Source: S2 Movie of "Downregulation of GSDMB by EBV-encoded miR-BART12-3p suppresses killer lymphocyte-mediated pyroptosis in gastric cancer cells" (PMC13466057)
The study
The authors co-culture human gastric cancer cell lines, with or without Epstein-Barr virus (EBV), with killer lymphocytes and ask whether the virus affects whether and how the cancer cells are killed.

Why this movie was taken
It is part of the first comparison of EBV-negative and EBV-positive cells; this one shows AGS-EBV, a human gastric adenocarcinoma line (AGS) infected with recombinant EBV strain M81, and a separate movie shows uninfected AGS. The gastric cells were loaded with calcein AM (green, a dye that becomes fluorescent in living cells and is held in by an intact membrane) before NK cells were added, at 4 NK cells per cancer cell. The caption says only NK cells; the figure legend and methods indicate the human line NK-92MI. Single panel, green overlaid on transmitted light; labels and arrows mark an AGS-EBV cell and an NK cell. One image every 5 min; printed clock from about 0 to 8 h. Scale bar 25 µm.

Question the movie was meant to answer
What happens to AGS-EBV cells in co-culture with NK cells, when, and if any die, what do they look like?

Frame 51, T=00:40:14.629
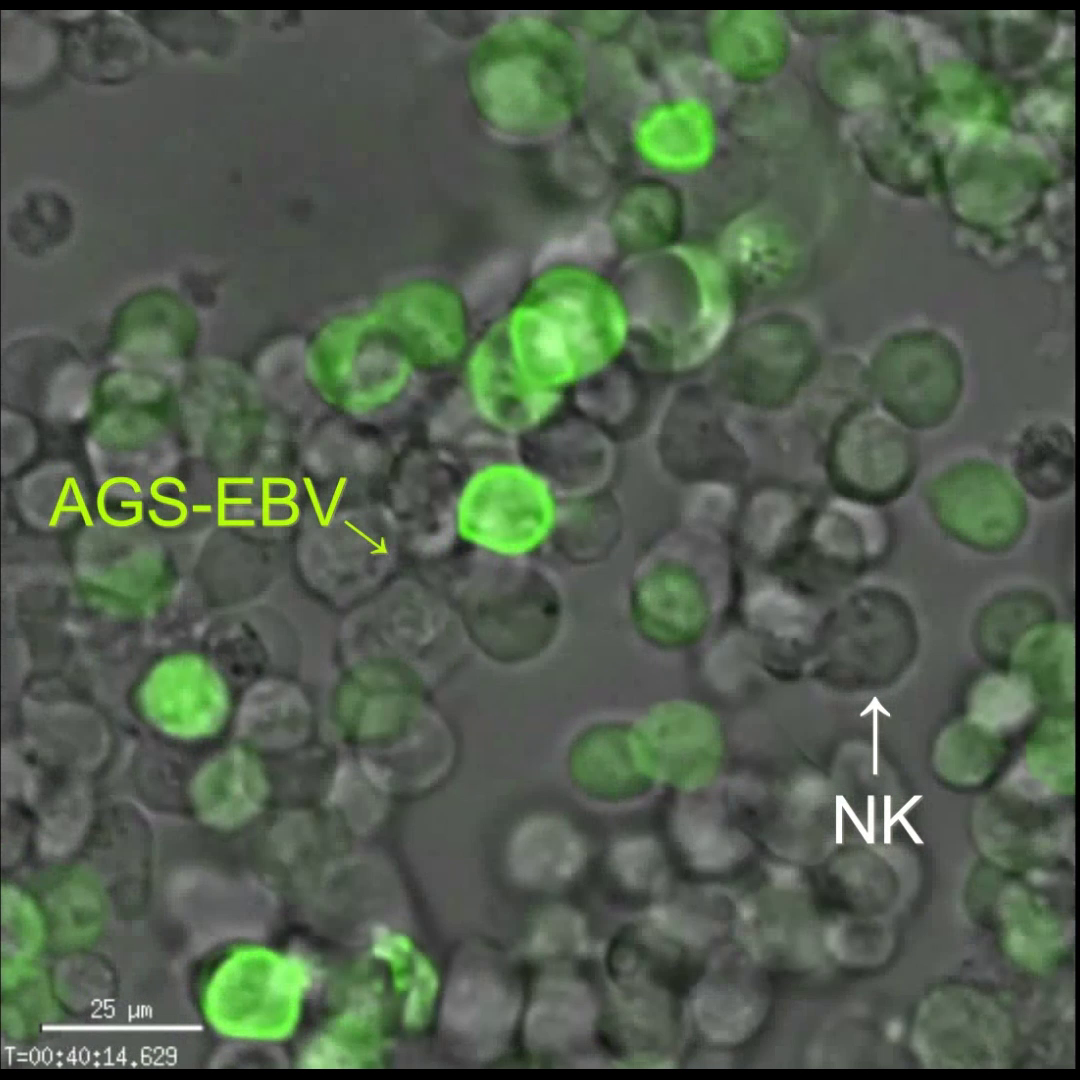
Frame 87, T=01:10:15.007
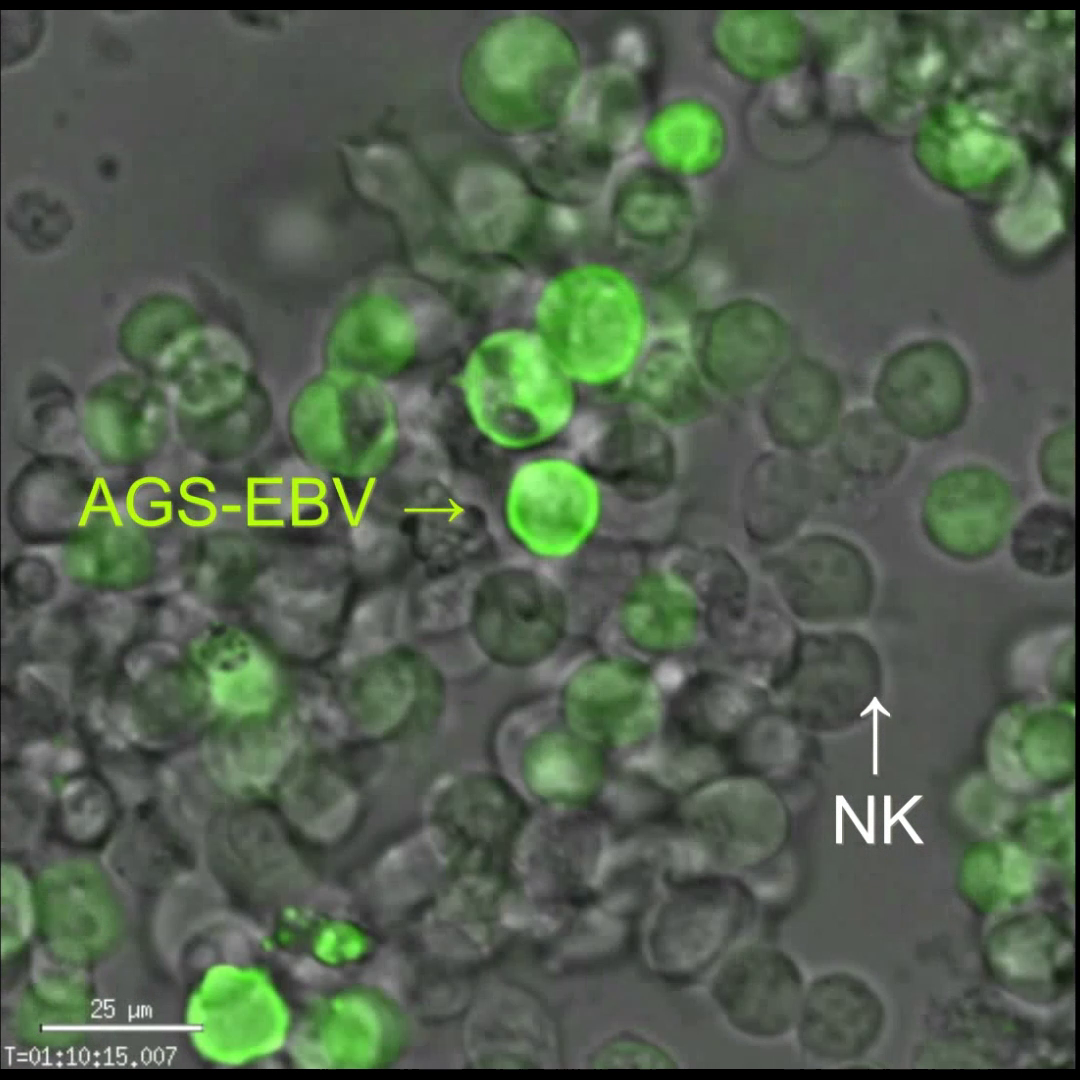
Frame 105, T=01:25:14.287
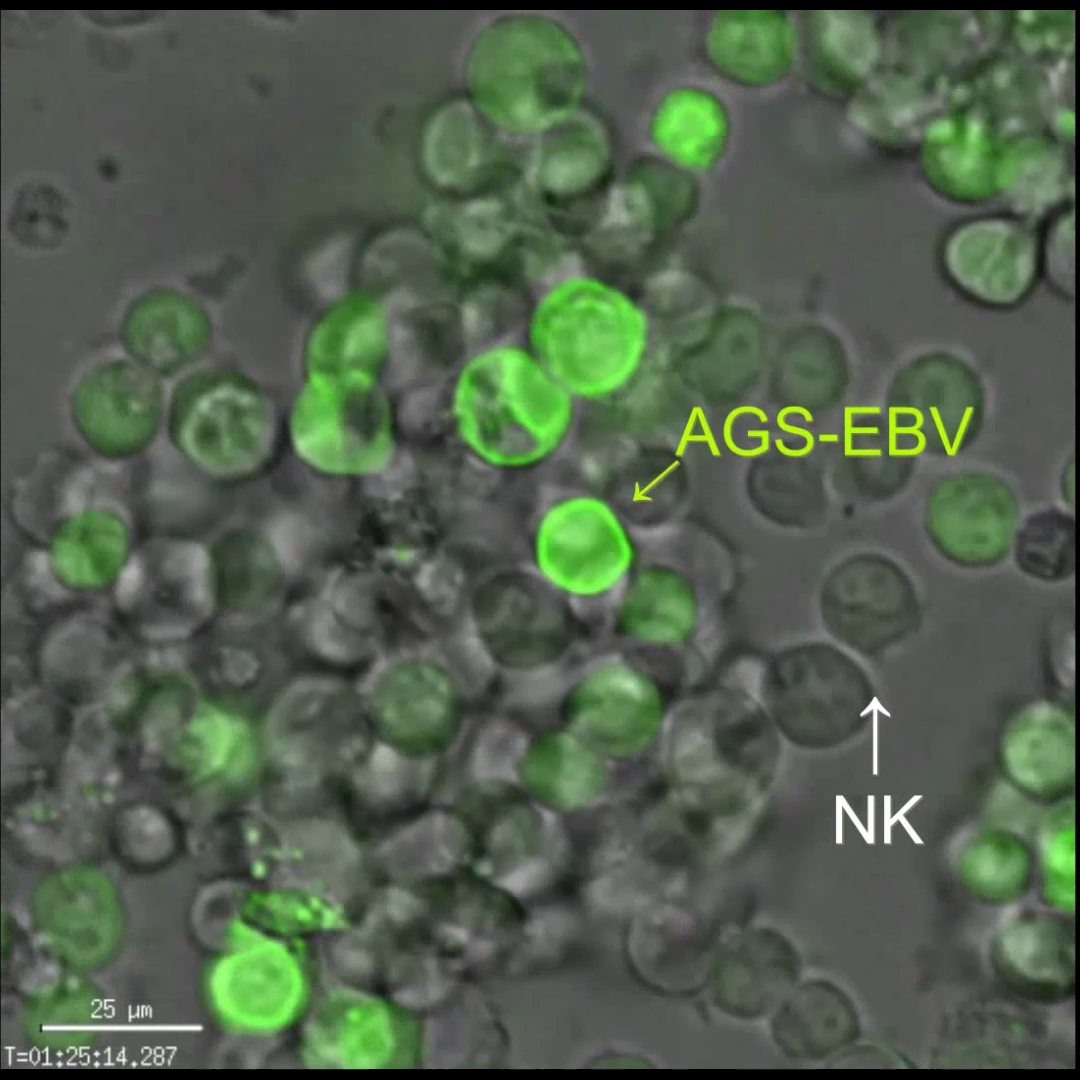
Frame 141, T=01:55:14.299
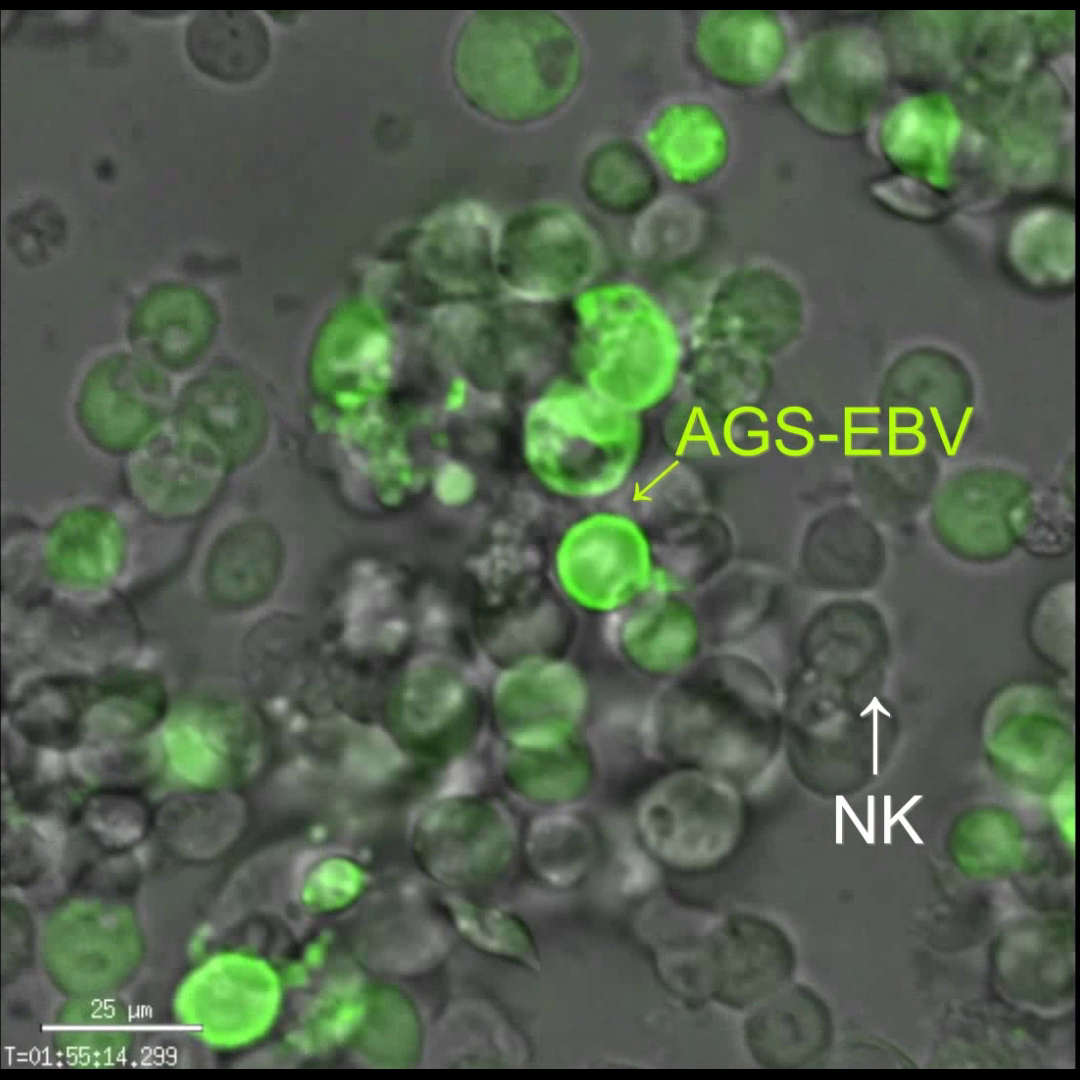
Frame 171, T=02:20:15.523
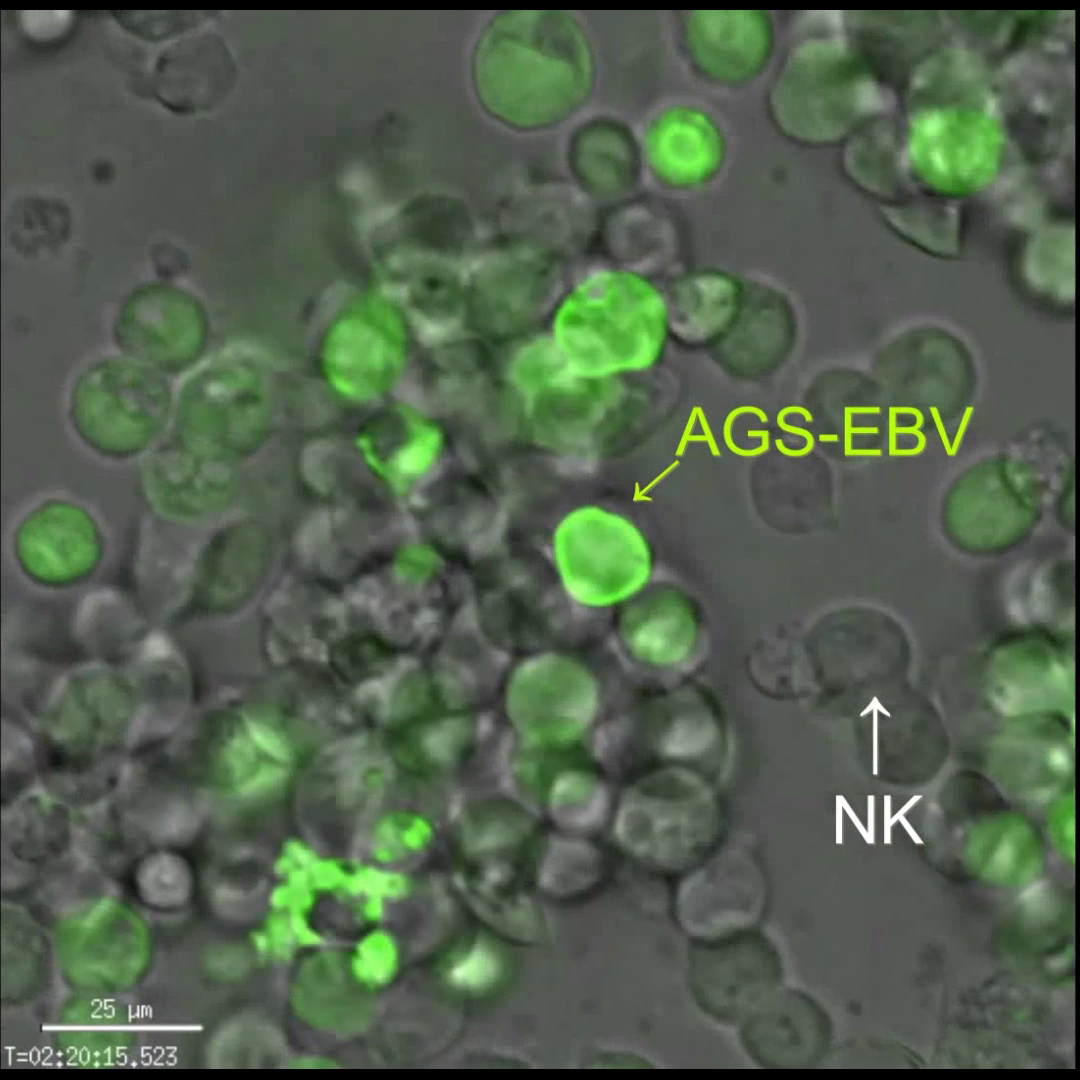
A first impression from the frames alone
Infected targets die late and one by one, as dye-retaining fragments rather than balloons. Seen: in the clear deaths (about 0:20, 1:35-1:55, 2:00-2:20, 7:40-7:55) a smooth bright cell becomes blebs or bead networks within about 10-20 min while the pieces stay calcein-bright. My earlier notes on the uninfected companion movie record smooth balloons from about 15 min and loss of nearly all bright signal by about 1 h. Inference: infection goes with a switch from lytic, pyroptosis-like killing to apoptosis-like killing, for example through less gasdermin, a different gasdermin isoform, or caspase activity dominating. A clonal difference between the lines or a different dye load is also possible.

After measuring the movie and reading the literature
Infected cancer cells crumble rather than balloon
When natural killer cells attack stomach cancer cells carrying Epstein-Barr virus, the cells that clearly die break into small pieces that keep their dye, whereas uninfected cells leak theirs and often balloon; the paper this movie belongs to already reports this.

Killer cells can end a target's life in two visible ways. If pores open in the outer membrane, the cell swells, may throw out a smooth balloon and loses its calcein. If it is dismantled from within, it shrinks and breaks into closed pieces that keep the dye.

What could not be tested comes first: no movie opened lacks NK cells, none carries a caspase or membrane dye, and there is no virus-cured clone. Cause is therefore taken from the paper, not from this movie.

Of ten clearly labelled S2 cells, four fragment, one ends as an irregular bright mass, two do not fragment in 8 h, and three go out of focus or fade and cannot be scored; none clearly throws out a balloon. For the marked cell, solidity drops from 0.97 to 0.52-0.71 with no loss of summed green; for the lower-left cell the sum dips and recovers, so retention there is less secure. An isolated cell keeps its brightness for 8 h, ruling out bleaching. In the AGS movie 24 of 24 tracked cells lose over half their green by 1 h; balloons are plain but were not counted per cell.

'Late' does not hold: three of the four fragmentations are over by 2:20. Vector-control AGS-EBV dims early and AGS control-mimic cells die over hours, so tempo differs between movies.

Fragments recur in SNU719 and vector-control AGS-EBV. AGS-EBV given gasdermin B isoform 3 balloons again, although some of those cells have no NK contact in the imaged plane.

The source paper reports all of this: AGS pyroptosis within 1 h, AGS-EBV apoptotic bodies at 7-8 h, about 80% versus under 10% scored pyroptotic, gasdermin B knockdown in AGS, rescue, and the viral microRNA. Cautions: surviving cells are counted as non-pyroptotic, and some Fig 6 LDH differences are not significant or very small. The caspase-3 blot (S1 Fig) could not be opened.

Another group reports that EBV lowers GSDME, a different gasdermin, with the opposite outcome under paclitaxel.

Verdict: a sound reading of form for the four counted deaths, 'late' overstated, and already the paper's first result.

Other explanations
1. Difference between derived lines rather than the virus. For: one AGS-EBV line. Against: SNU719 also fragments; GSDMB restoration brings balloons back in the same line. Sole cause about 12%; it could still act through low GSDMB.

2. Dye load, focus or bleaching artefact. For: S2 starts with many dim cells, the cluster moves through focus, 3 of 10 cells cannot be scored. Against: isolated cell steady for 8 h, fragmentation seen in focus, bright S5 cells also become granular. About 3% for form.

3. Slower or weaker killing rather than a change in form. For: 2 of 10 cells do not fragment in 8 h, and the Methods count surviving cells as non-pyroptotic. Against: individual deaths are visibly beaded and flow cytometry separates the populations. Probably an added contribution, not the whole.

4. GSDME or GSDMD rather than GSDMB. For: PMC12735423 reports EBV lowers GSDME. Against: it finds GSDME already low in AGS; here GSDME is undetected, and GSDMB knockdown and restoration shift the form. About 5%.

5. Light or handling rather than NK cells. For: some S6 cells balloon with no touching NK cell in the imaged plane. Against: the isolated S2 cell survives 8 h of imaging. No NK-free movie was opened, so a contribution in S1 and S6 is not excluded.

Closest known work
PMC13466057 (source, opened): same movie, same observation, same explanation, with quantification, knockdown and rescue. Nothing about the form of death is left as new; only the scattered timing of single deaths is not plotted.

PMC12735423 (opened, passages): EBV lowers GSDME in gastric lines. Same: EBV lowers a gasdermin. Differs: chemotherapy rather than NK cells, another gasdermin, and paclitaxel gives more, not less, pyroptosis in EBV-positive MKN1.

PMC10154425 (abstract only): GSDMB isoforms and granzyme A cleavage decide pyroptosis in cancer cells; no EBV in the abstract.

PMC6505044 (abstract only): caspase-1 gives apoptosis when gasdermin D is missing; same logic, different trigger.

PMC7794676 and PMC7595122 (abstracts only): reviews of gasdermins and the switch between apoptosis and pyroptosis.

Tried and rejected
Automatic tracking of S2 cells works for the isolated cell but jumps between neighbours in the cluster (the 'marked' and 'lowerleft' tracks in a check are wrong and were not used); deaths were measured in fixed regions and by eye. A first combined script returned nothing. Whole-field bright area in S2 stays at 1.7-2.5%, but cells enter the field, so it was not used as survival. Mean brightness of thresholded pixels (about 100 throughout) is not evidence of retention because of the threshold; summed green is. Bleaching, saturation and held frames do not explain the beads. Lateness as a property of infection rejected: S5 bright area 0.038, 0.021, 0.014, 0.009 at roughly 0:30, 1:00, 1:30, 2:00 (bleaching not separated), and S9 AGS cells lose dye over more than 2 h.

